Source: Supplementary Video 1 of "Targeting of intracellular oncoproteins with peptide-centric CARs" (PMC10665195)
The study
The authors engineer human T cells with chimeric antigen receptors (CARs) meant to recognise a peptide from the intracellular protein PHOX2B when it is presented on the tumour cell surface by certain HLA molecules, and test them on neuroblastoma cells.

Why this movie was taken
It is the on-target co-culture assay. SKNAS human neuroblastoma cells (HLA-A*24:02, PHOX2B-positive) are cultured with primary human T cells carrying the 10LH CAR, at five T cells per tumour cell, in a 96-well plate. Single panel, Incucyte live imaging: grey is the transmitted-light image; red is a caspase-3/7 reagent that reports caspase activity (apoptosis). The first frame also has a diffuse red glow towards its edges, which the paper does not explain. No green channel is evident in the frames supplied. Printed clock from 0d 0h 0m to 1d 21h 0m, probably about 1 h per frame; when the T cells were added relative to this clock is not stated. Scale bar 400 µm; field 1.75 x 1.29 mm.

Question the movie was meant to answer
How do the tumour cells, the T cells and the caspase signal behave over time in this co-culture?

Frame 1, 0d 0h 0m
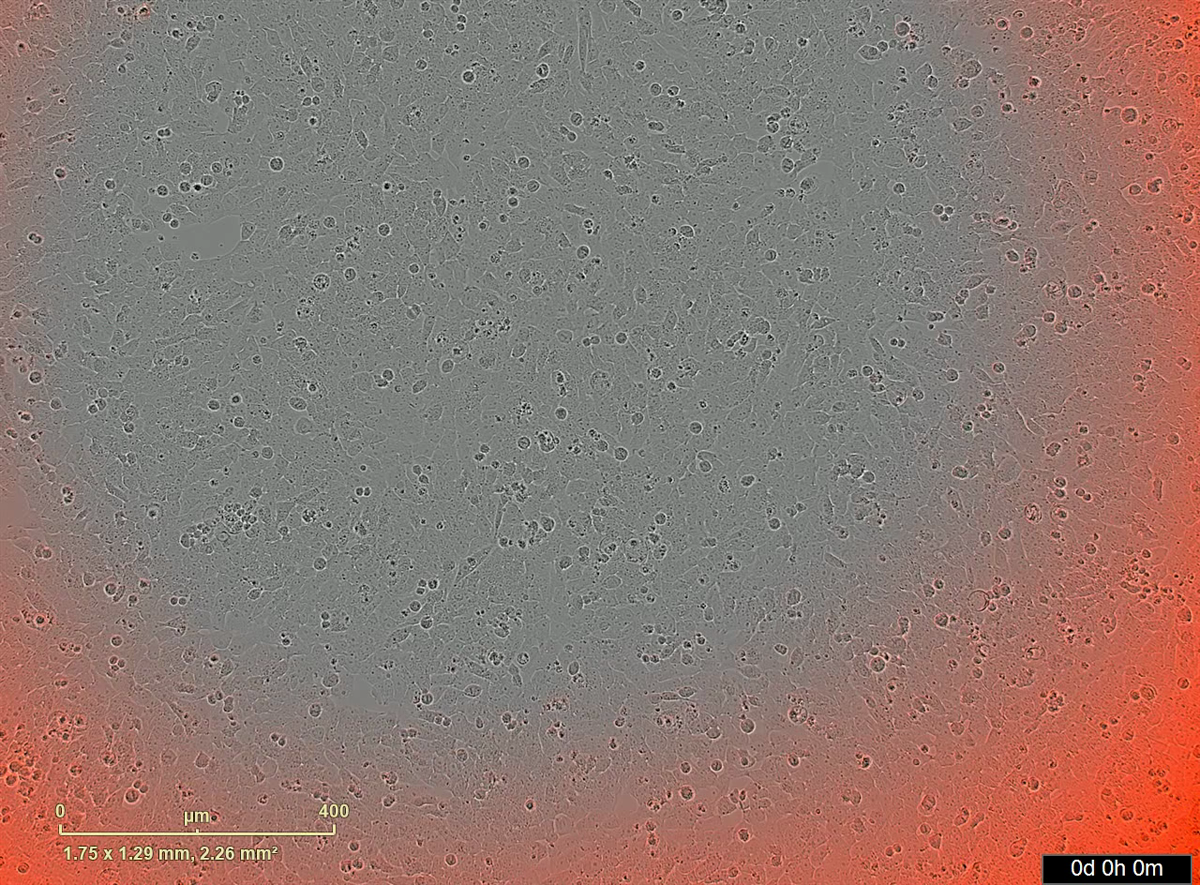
SKNAS neuroblastoma cells form a nearly continuous adherent sheet here, and the assay asks whether 10LH CAR T cells can find and kill them. PHOX2B is a transcription factor inside the cell, out of an ordinary CAR's reach. Tumour cells, however, normally degrade some of their proteins and display the peptides on HLA, here HLA-A*24:02. A CAR that binds this peptide-HLA complex should activate the T cell to deliver perforin and granzymes, which can switch on caspase-3/7 in the target. The reporter shows caspase activity but not cell identity, so a dying T cell could also light up.

At this moment the sheet looks largely intact: flat, polygonal to spindle-shaped cells abut one another, with only small bare patches. Scattered larger round cells are probably tumour cells in division or loosely attached, while granular, fragmented clusters suggest some background death. Smaller round cells, some in pairs, are probably also rounded or just-divided tumour cells and debris; they are far too few for five T cells per tumour cell, so the T cells have probably not been added. No distinct cell-sized caspase signal stands out. The smooth peripheral glow ignores cell boundaries and looks the same in the paper's co-culture with another tumour line, so it is probably background and not apoptosis. Widespread killing is therefore not evident yet.

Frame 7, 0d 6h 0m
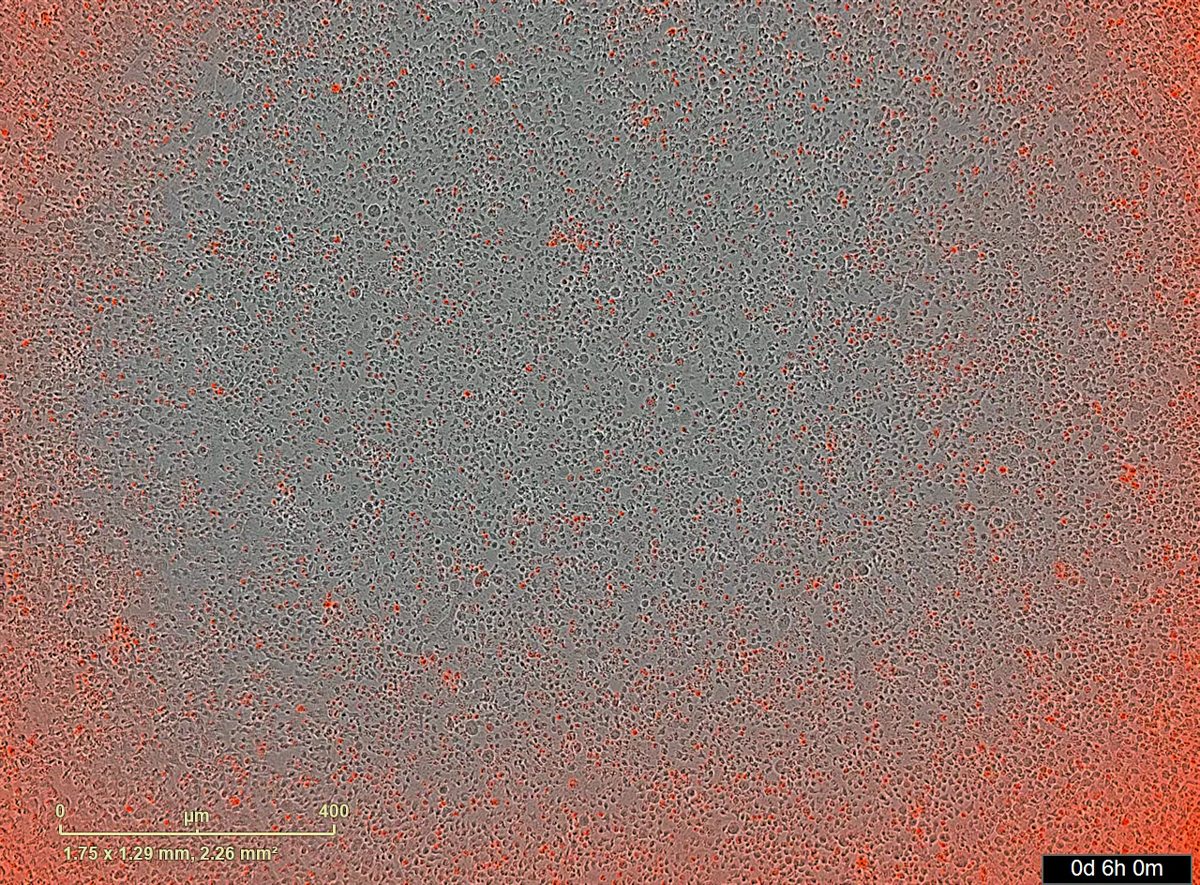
The CAR T cells have now reached the tumour sheet, and contact has begun without collapse of the culture. Small round cells appear in large numbers between 1 and 2 h, too abruptly for division, so they were probably added then. By 3 h they carpet the tumour cells, at roughly 7,000 cells per square millimetre. Many have become angular or elongated, as T cells do when they adhere and crawl, though shape alone does not show that the CAR has bound its target.

Discrete caspase-positive spots are few at 2 h, widespread by 3 h, and then increase little, with some brighter clusters by 6 h. Early granzyme-driven tumour death could explain some, but many spots are small and appear almost with the T cells. Similar spots appear at 3 h when 10LH T cells meet SW620 cells, which lack PHOX2B, in the paper's off-target assay. Much of this first wave therefore probably does not need antigen, and T cells dying after handling are the likeliest source. The layer hides most tumour cell outlines, but no large gaps have opened.

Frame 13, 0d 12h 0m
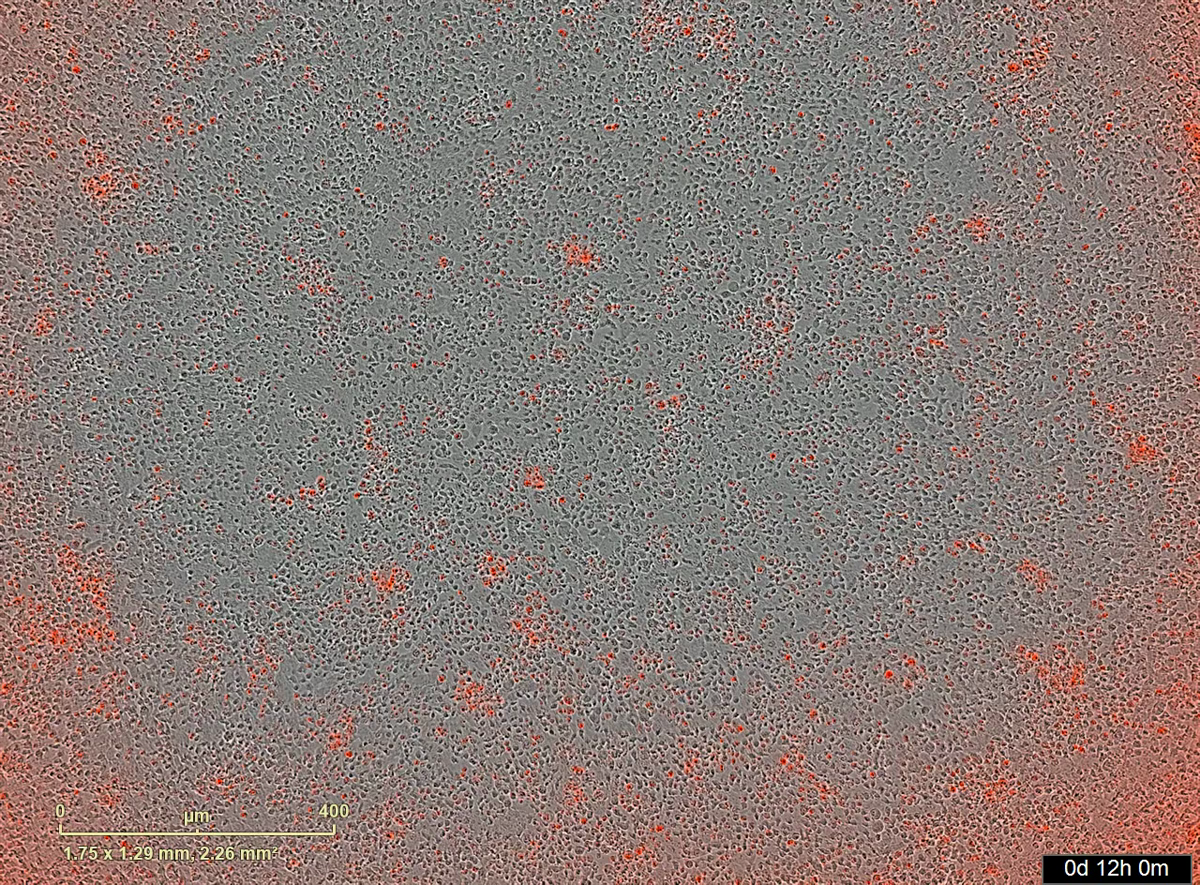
The CAR T cells and dying cells are now organising into local foci, as expected if T cells gather where they find antigen and kill there. At 6 h most caspase activity sat in small scattered spots. By 12 h these are somewhat sparser, and many positive cells lie in clumps tens of micrometres to over 100 µm wide. The clumps build gradually: a loose group in the upper centre condenses by about 8 h and persists, while others emerge around 10 to 12 h. Fading peripheral glow makes some easier to see, but they also form in the centre, where glow was minimal.

Activated T cells often cluster on targets and recruit others through chemokines, so these are probably early killing sites. However, crawling T cells could also sweep already dead cells together, and the reporter cannot separate tumour from T cell death. With antigen-negative SW620 cells, the early spots fall by about 60% over the same hours and no such clumps form. Here they fall by only about a quarter, and the positive area in the centre holds steady. The thinning fits a passing wave of handling-related T cell death, while the clumps and sustained signal probably mark the antigen-driven response. No large-scale loss of the tumour sheet is evident.

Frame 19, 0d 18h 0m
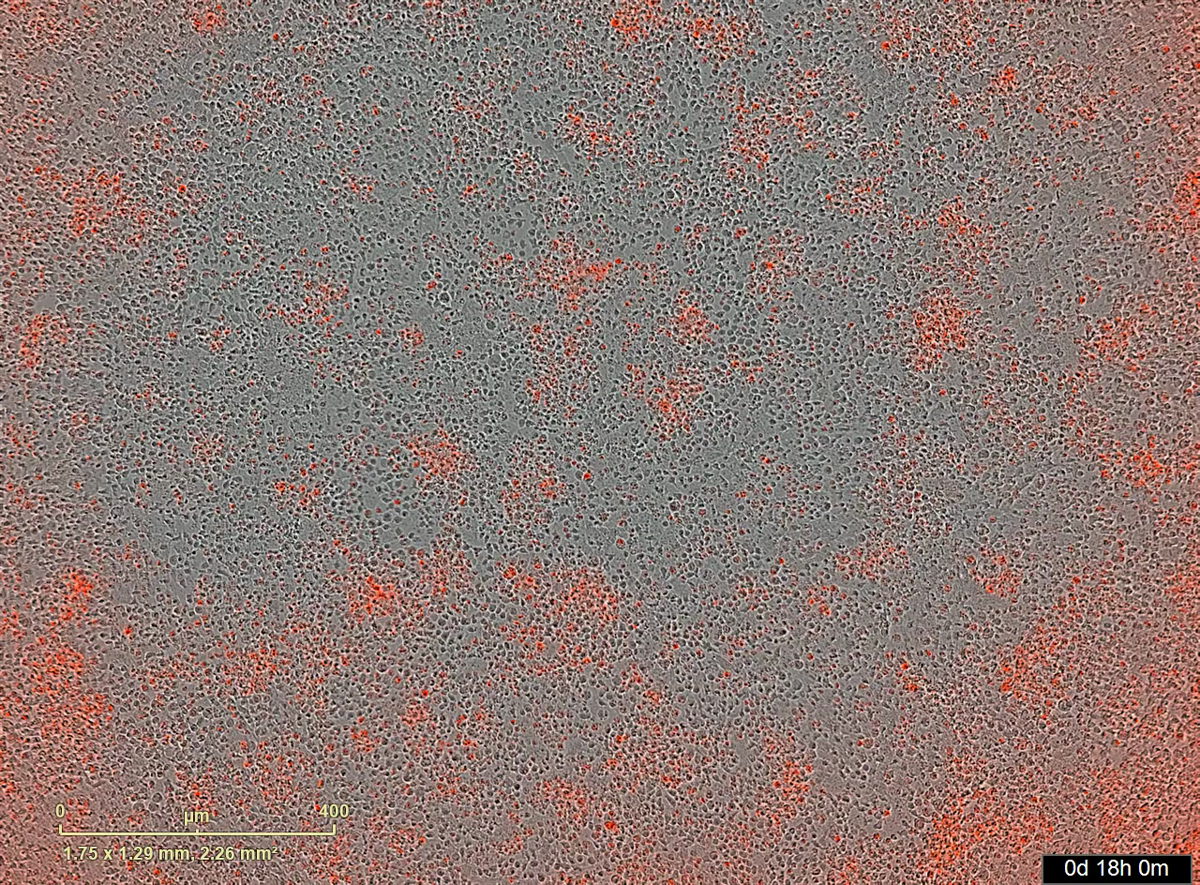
The CAR T cell response is spreading, with more foci forming and existing ones widening, as expected if engaged T cells recruit neighbours. Between 12 and 18 h, compact caspase-positive knots give way to patches often 100 µm or more across. The growth is gradual and the foci are mobile: in the lower centre one knot stays put and enlarges, two neighbours merge by 18 h, and another loosens and disperses after about 16 h. This weakens my reading of each clump as a fixed killing site. Some are probably T cell aggregates, which activated T cells can form through LFA-1 and ICAM-1 (shown in mouse tumours, PMC6143661), carrying dead cells and debris with them.

Caspase-positive area has nevertheless more than doubled in the centre, where peripheral glow contributes little, so new apoptosis is likely, although crowding of dim cells could exaggerate it. T cells have thinned around some foci. The clearest gap opens left of centre from about 16 h, between foci, and by 18 h it is a smooth area crossed by a few small cells. It could be tumour sheet or bare plastic, so tumour clearance remains unproven.

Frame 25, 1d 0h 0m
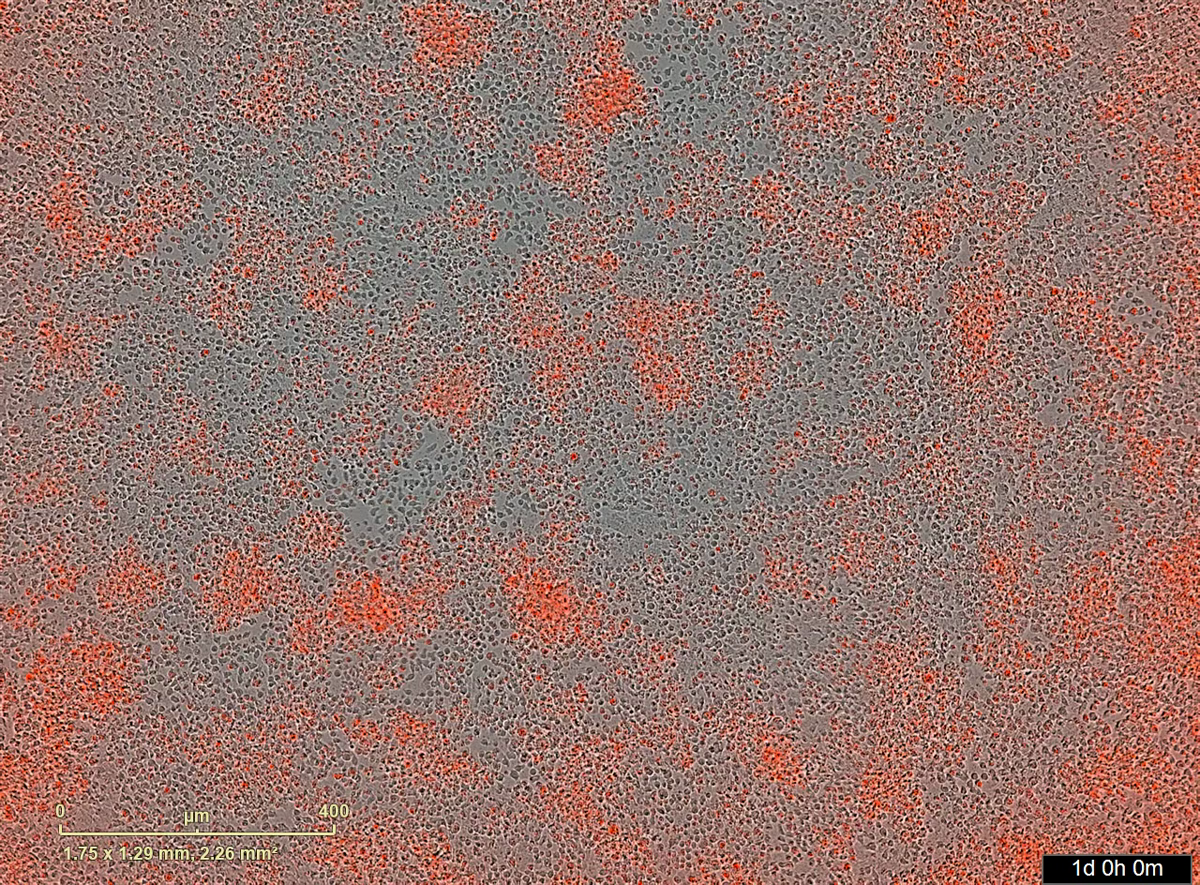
The tumour sheet is probably now breaking up, as the CAR T cell response passes from scattered foci to broad patches of death. Existing foci thicken and brighten over the six hours, notably the pair in the lower centre. A new dense one condenses near the upper edge, mostly after 22 h. Total caspase signal across the field, corrected for background, rises by close to half, so apoptosis is probably still accumulating and not just being gathered together.

Smooth gaps are widening beside these foci. The one left of centre, already open at 18 h, persists, changing shape as small cells move through it, and others follow. By 20 to 24 h its emptiest parts are smoother than the tumour sheet was at 0 h and show no polygonal outlines, so I now favour bare plastic over intact sheet, although very flat tumour cells could be missed. Dying tumour cells probably lose adhesion and round up into the clumps; contracting aggregates could also drag living cells away. Small cells remain abundant between foci, and some caspase-positive ones may be T cells dying after activation.

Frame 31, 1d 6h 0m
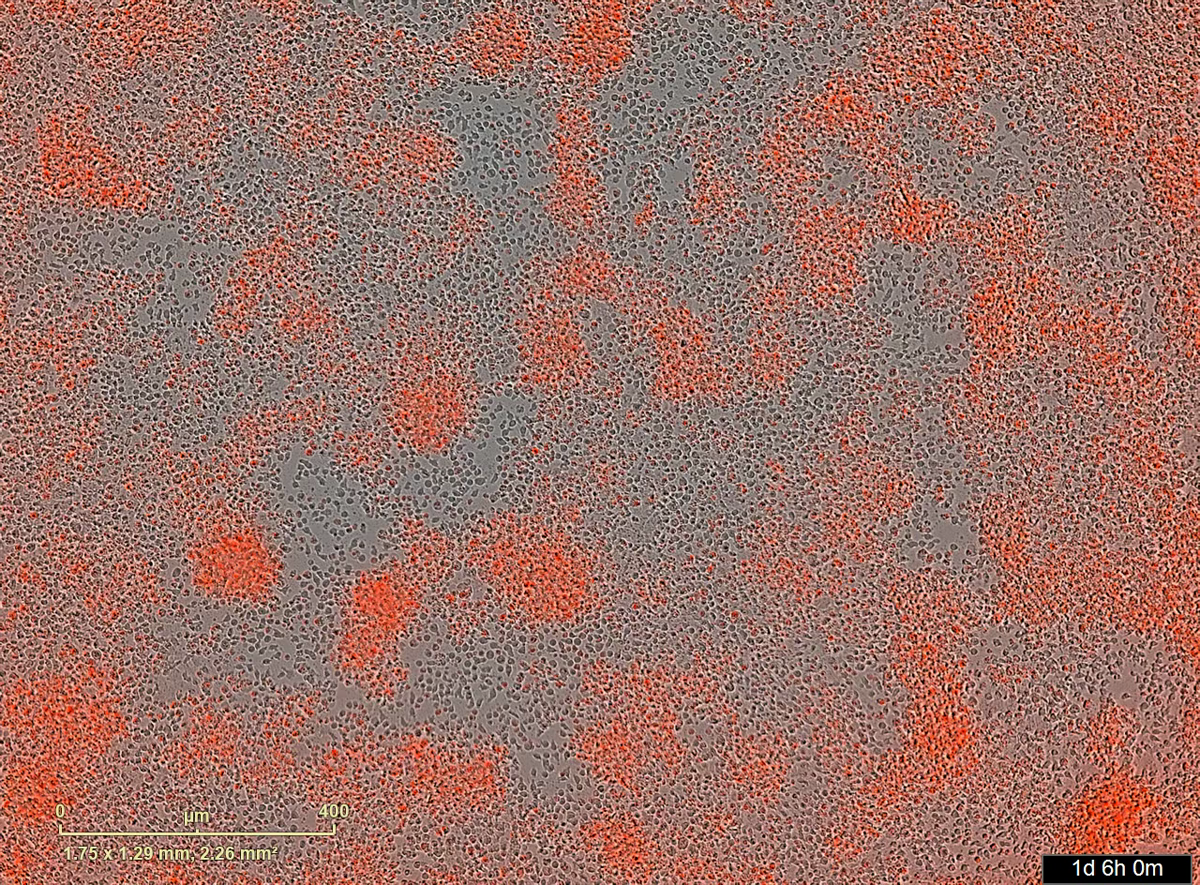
The culture is separating into dense, caspase-rich aggregates and thinly populated clearings, as expected if cells pull together where the tumour sheet has lost its hold. In the lower centre, the left focus condenses from a loose patch, mostly after 26 h, and its neighbour shortens into a compact clump. The third tightens by about 26 h but then spreads again, so compaction is reversible. Another dense focus appears in the lower right corner from about 28 h.

The clearing between these foci partly refills with small cells at 26 h, then reopens and widens. Its sparse, angular, mostly caspase-negative cells are probably living T cells crawling over exposed plastic, and no polygonal sheet is visible there, which strengthens the case for local tumour loss. Loss is uneven: beside the third focus a flat, finely granular patch, possibly residual tumour sheet, is still exposed at 27 h but is covered or gone by about 30 h.

Crowding sharpens the foci, but it only redistributes signal. The field's total caspase signal, corrected for background, rises by about 30% in six hours, so killing probably continues, though surviving tumour cells could be hidden inside the aggregates.

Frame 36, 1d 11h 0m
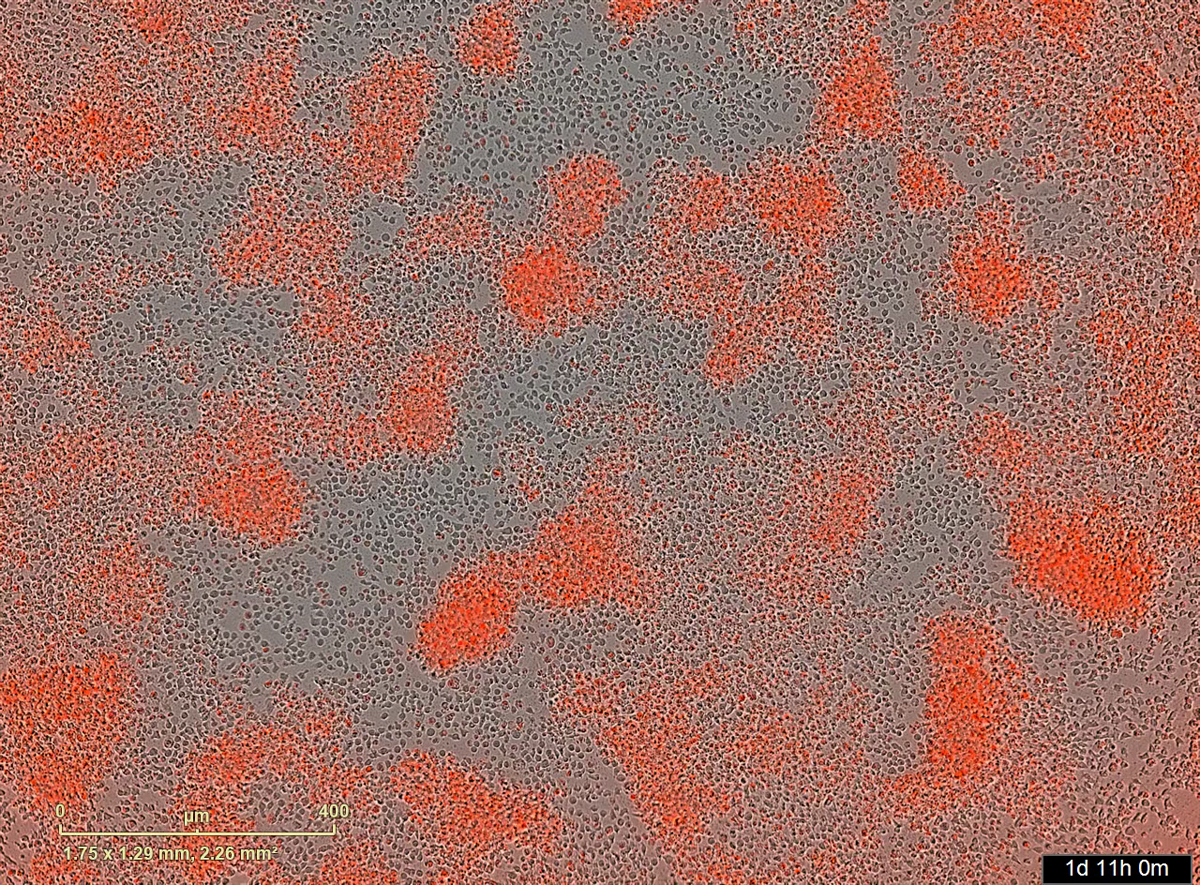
Living cells are probably hauling loosened aggregates together while other T cells spread through the space left behind. The two right-hand foci of the lower-centre trio become joined by a bridge of cells by about 33 h, and the left partner then condenses against its neighbour. Farther up, two loose patches merge around 33 to 34 h and compact by 35 h. A broad band near the right edge also tightens into a dense clump.

The three lower-centre foci shift by about 70 to 130 µm in five hours while others move by 20 to 50 µm, and neighbours move in different directions, which argues against stage drift or a uniform current. Dead cells cannot crawl, so motile T cells probably drive this, and the clumps can no longer be firmly anchored by an intact tumour sheet. The clearings widen and fill more evenly with separate, mostly caspase-negative cells, probably surviving T cells.

Caspase signal drains from the spaces as it concentrates in clumps, so local brightening is partly gathering. The total over the field still rises by nearly a fifth, however, so some apoptosis probably continues.

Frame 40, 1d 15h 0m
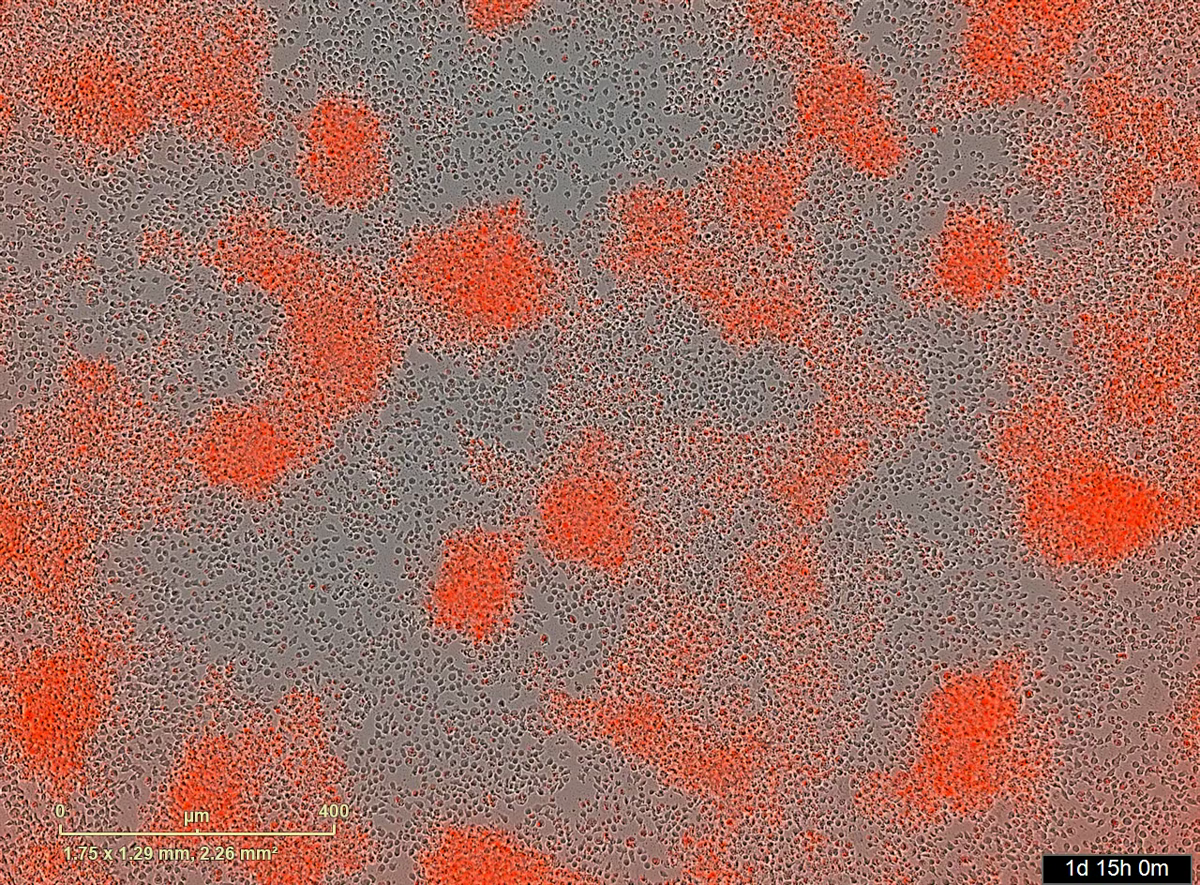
The culture is behaving like a set of cohesive, motile aggregates that fuse, separate and round up, so living cells within them probably still adhere and pull. In the upper centre, two foci join by about 36 to 37 h, then the merged mass rounds up, ending roughly 85 µm from where it began by 39 h. To its left, loose patches link into a dense arc by 38 h that reaches the neighbouring focus. The lower-centre pair nearly separates, touches again at 38 h, then parts into two rounded clumps, so the bridge I described was a passing contact.

Activated T cells probably supply this movement and adhesion, although surviving tumour cells inside the clumps could contribute. Caspase signal rises mainly where cells crowd together, yet the field's background-corrected total also grows by about 12% in four hours, more than gathering alone should give. Some death probably continues, but dead cells can retain the reporter, so the signal is not a killing rate. The clearings hold scattered, mostly caspase-negative small cells, probably living T cells, and no tumour sheet visibly regrows there, which fits lasting local tumour loss.

